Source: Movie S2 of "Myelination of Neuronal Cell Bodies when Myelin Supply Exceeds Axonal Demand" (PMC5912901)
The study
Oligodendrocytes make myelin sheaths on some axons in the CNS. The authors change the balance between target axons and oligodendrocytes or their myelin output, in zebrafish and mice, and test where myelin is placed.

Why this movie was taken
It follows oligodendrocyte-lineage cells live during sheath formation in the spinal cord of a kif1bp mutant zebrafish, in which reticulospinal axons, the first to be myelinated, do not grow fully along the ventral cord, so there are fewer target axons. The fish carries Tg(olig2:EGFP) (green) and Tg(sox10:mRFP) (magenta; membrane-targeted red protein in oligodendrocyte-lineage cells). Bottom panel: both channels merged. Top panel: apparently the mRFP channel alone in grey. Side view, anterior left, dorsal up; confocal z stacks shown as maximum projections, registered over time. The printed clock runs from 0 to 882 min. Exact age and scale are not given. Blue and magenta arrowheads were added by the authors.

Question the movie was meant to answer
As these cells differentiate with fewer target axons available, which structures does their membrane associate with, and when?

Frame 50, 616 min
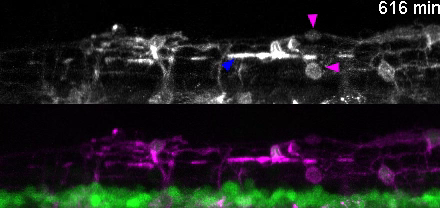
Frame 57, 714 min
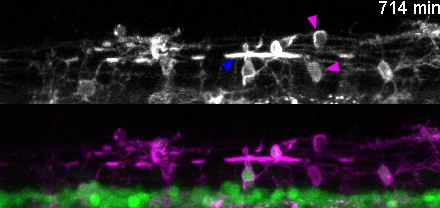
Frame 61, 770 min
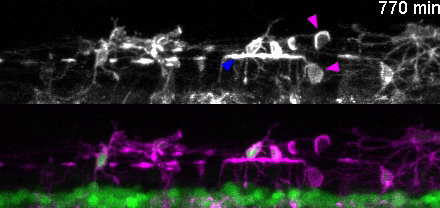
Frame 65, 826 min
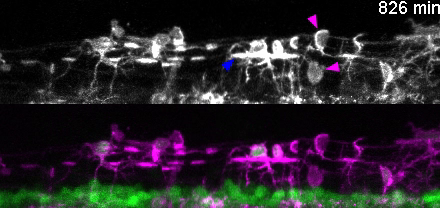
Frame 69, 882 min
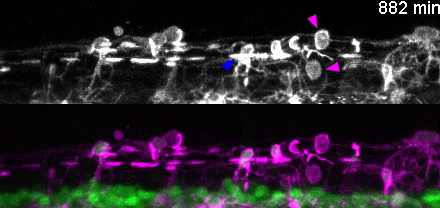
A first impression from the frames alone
Two cup-shaped membranes may form in series on one dorsal process, both opening away from the parent soma. Seen: the stout dorsal branch (frames 53-57) becomes a small crescent by frame 59. The crescent thickens but stays open to frame 69. A thin thread runs past it to the dorsal profile, whose own cap starts on the side nearest the oligodendrocyte and closes last on the far, posterior side. Established: an exploratory process can flatten into a sheet over a cell body. Inference: one process may start wraps en passant, with membrane spreading outward from the parent cell and the distal wrap completing while the proximal one stalls. The background does not describe serial wraps or closure polarity.

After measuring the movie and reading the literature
Possible second, unfinished cell-body wrap beside a finished one
In one zebrafish with too few axons to insulate, membrane gathers first on the near side of one cell body until the body looks enclosed, and a small open crescent lies between it and a myelin-making cell, but the flattened movie cannot show that the crescent wraps anything or shares the same process.

The decisive tests cannot be run: the movie is a maximum projection with all lineage cells labelled, no marker shows a body inside the crescent, and there is no second time-lapse. What follows is one crescent and one dorsal wrap in one fish.

When target axons are scarce, zebrafish oligodendrocytes also put membrane round neuronal cell bodies. The dorsal rounded profile is one of the wraps the authors arrow. The lead asks whether its process also bears a second, stalled wrap, and whether wraps spread away from the parent cell.

Much of the description is there. Between the central soma and the dorsal profile lies a small crescent whose open side faces posteriorly in 9 of 9 frames, 61-69. The dorsal profile begins as a faint patch and disc; its anterior rim brightens first, at frame 53, and its posterior rim fills last, at 67-69. Near-side-first survives shifts of the measuring centre. The later order is less clean: at frames 56-61 the ventral side is at least as dim as the posterior, and a new bright process touches it ventrally as that side brightens.

Several results weaken the story. A plate stood in the crescent's position from frame 42, so it was not newly formed at 53-59. Its fitted radius is about 4.4 pixels against 7-8 for the neighbouring cap, with no disc inside; it may be a folded branch or short sheath. It is joined to the soma in projection, but its join to the thread could not be decided. A faint line also continues beyond the dorsal profile towards a posterior cell.

There is no support for a general polarity rule. Of three profiles measured, one starts on the parent's side, one is ambiguous, and one is brightest away from the nearest soma, its parent unknown.

The paper reports the wrap and its timing, but not the crescent or the closure order. Its stills come close: Figure 2A shows one isolated kif1bp oligodendrocyte with two adjoining cups on one thin process, and Figure 1D a chain of three wrapped neurons. The nearest later paper, PMC6912162, reports that an exploratory process becomes a sheet-like protrusion that directly enwraps the body; near-side-first covering would follow from that (inference).

The best reading is a known kind of cell-body wrap beside an unexplained membrane plate. Serial wraps with a stalled proximal cup are not excluded, at about 15%. The original z stacks, or single-cell labelling with a neuronal marker, would decide.

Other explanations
(a) Crescent is a folded branch or short sheath/paddle seen obliquely, no body inside. For: plate from f42, about 220 min before f58; radius about 4.4 px against 7-8; no disc. Against: one-sided concavity in 9 of 9 frames. About 50%.
(b) Crescent is a partial wrap of a cell body on a branch separate from the thread, which passes dorsally at another depth. For: thread skims its dorsal tip; joining test undecided. Against: thread seems to start at the branch tip, f42-49. About 15%. (The serial case is about 20%; the remaining 15% is a dendrite, a large axon or other target.)
(c) Separate question: profile fed by a posterior or new cell. For: line continues posteriorly; a bright process touches its ventral side at f64-69 as the ventral rim rises. Against: first rim is on the central cell's side, 11 frames before. About 25%; that process may produce the late ventral brightening.
(d) General rule that wraps spread away from the parent. Counts: of 3 profiles measured, 1 starts on the near side (dorsal), 1 is ambiguous, 1 is against. Ventral: rim vector 113-136 degrees at f42-44, 69-95 at f45-48, central soma at 154, with an overlying sheath in the measured ring. Left (x~174): posterior and ventral rims brightest at f62-69 (vector -21 to -70), away from the nearest soma at x~160, but parent unknown and sheaths overlap. Not supported.
(e) Drift or brightness artefact: cannot make the cups, may exaggerate thickening.

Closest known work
Nearest: PMC6912162 (opened). Time-lapse of zebrafish oligodendrocytes: almost all cell-body myelination arises by an exploratory process becoming a sheet-like protrusion that directly enwraps the body; in controls such processes almost always retract. Same: mechanism, from which near-side-first covering follows. Differs: nfascb loss; no serial wraps or closure order in the passages read.
PMC5912901 (source, opened): same mutant; several wraps per cell; two cups on one process in a still. Differs: no time order.
PMC6805957 (opened, keyword passages): wraps and their retraction in cntn1b, caspr, nfascb mutants. PMC9929266 (opened, keyword passages): domoic acid, loss of targets, wrapped bodies. PMC7523326 (opened, keyword passages): cites ectopic wrapping. None gives serial order in what I read. PMC10198724 (abstract only): repeated axonal ensheathment with low stabilization.
Left as new: only the near-side-first rim order of one wrap, and one unexplained open crescent beside it.

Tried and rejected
Crescent orientation before f58: unstable, not used. First rim measurement with a floating centroid was pulled by the thread and new process at f65-69; replaced by fixed centres and a nine-way centre shift. Per-column 3-MAD thread test missed a thread visible by eye; replaced by averaged ridges. Dark-hole test for an unlabelled body behind the crescent: 13-27 at f42-64 against 5-17 in a control patch, no silhouette. Circle fits on near-straight rims (f53-54) and angular spans inflated by attached membrane (f60, 63, 66-69) not used. Path test of crescent-thread continuity: undecided. General closure polarity: 1 for, 1 ambiguous, 1 against of 3 profiles. Bright arc at x~355, f62-69: changes shape every frame, not a reproducible cup.

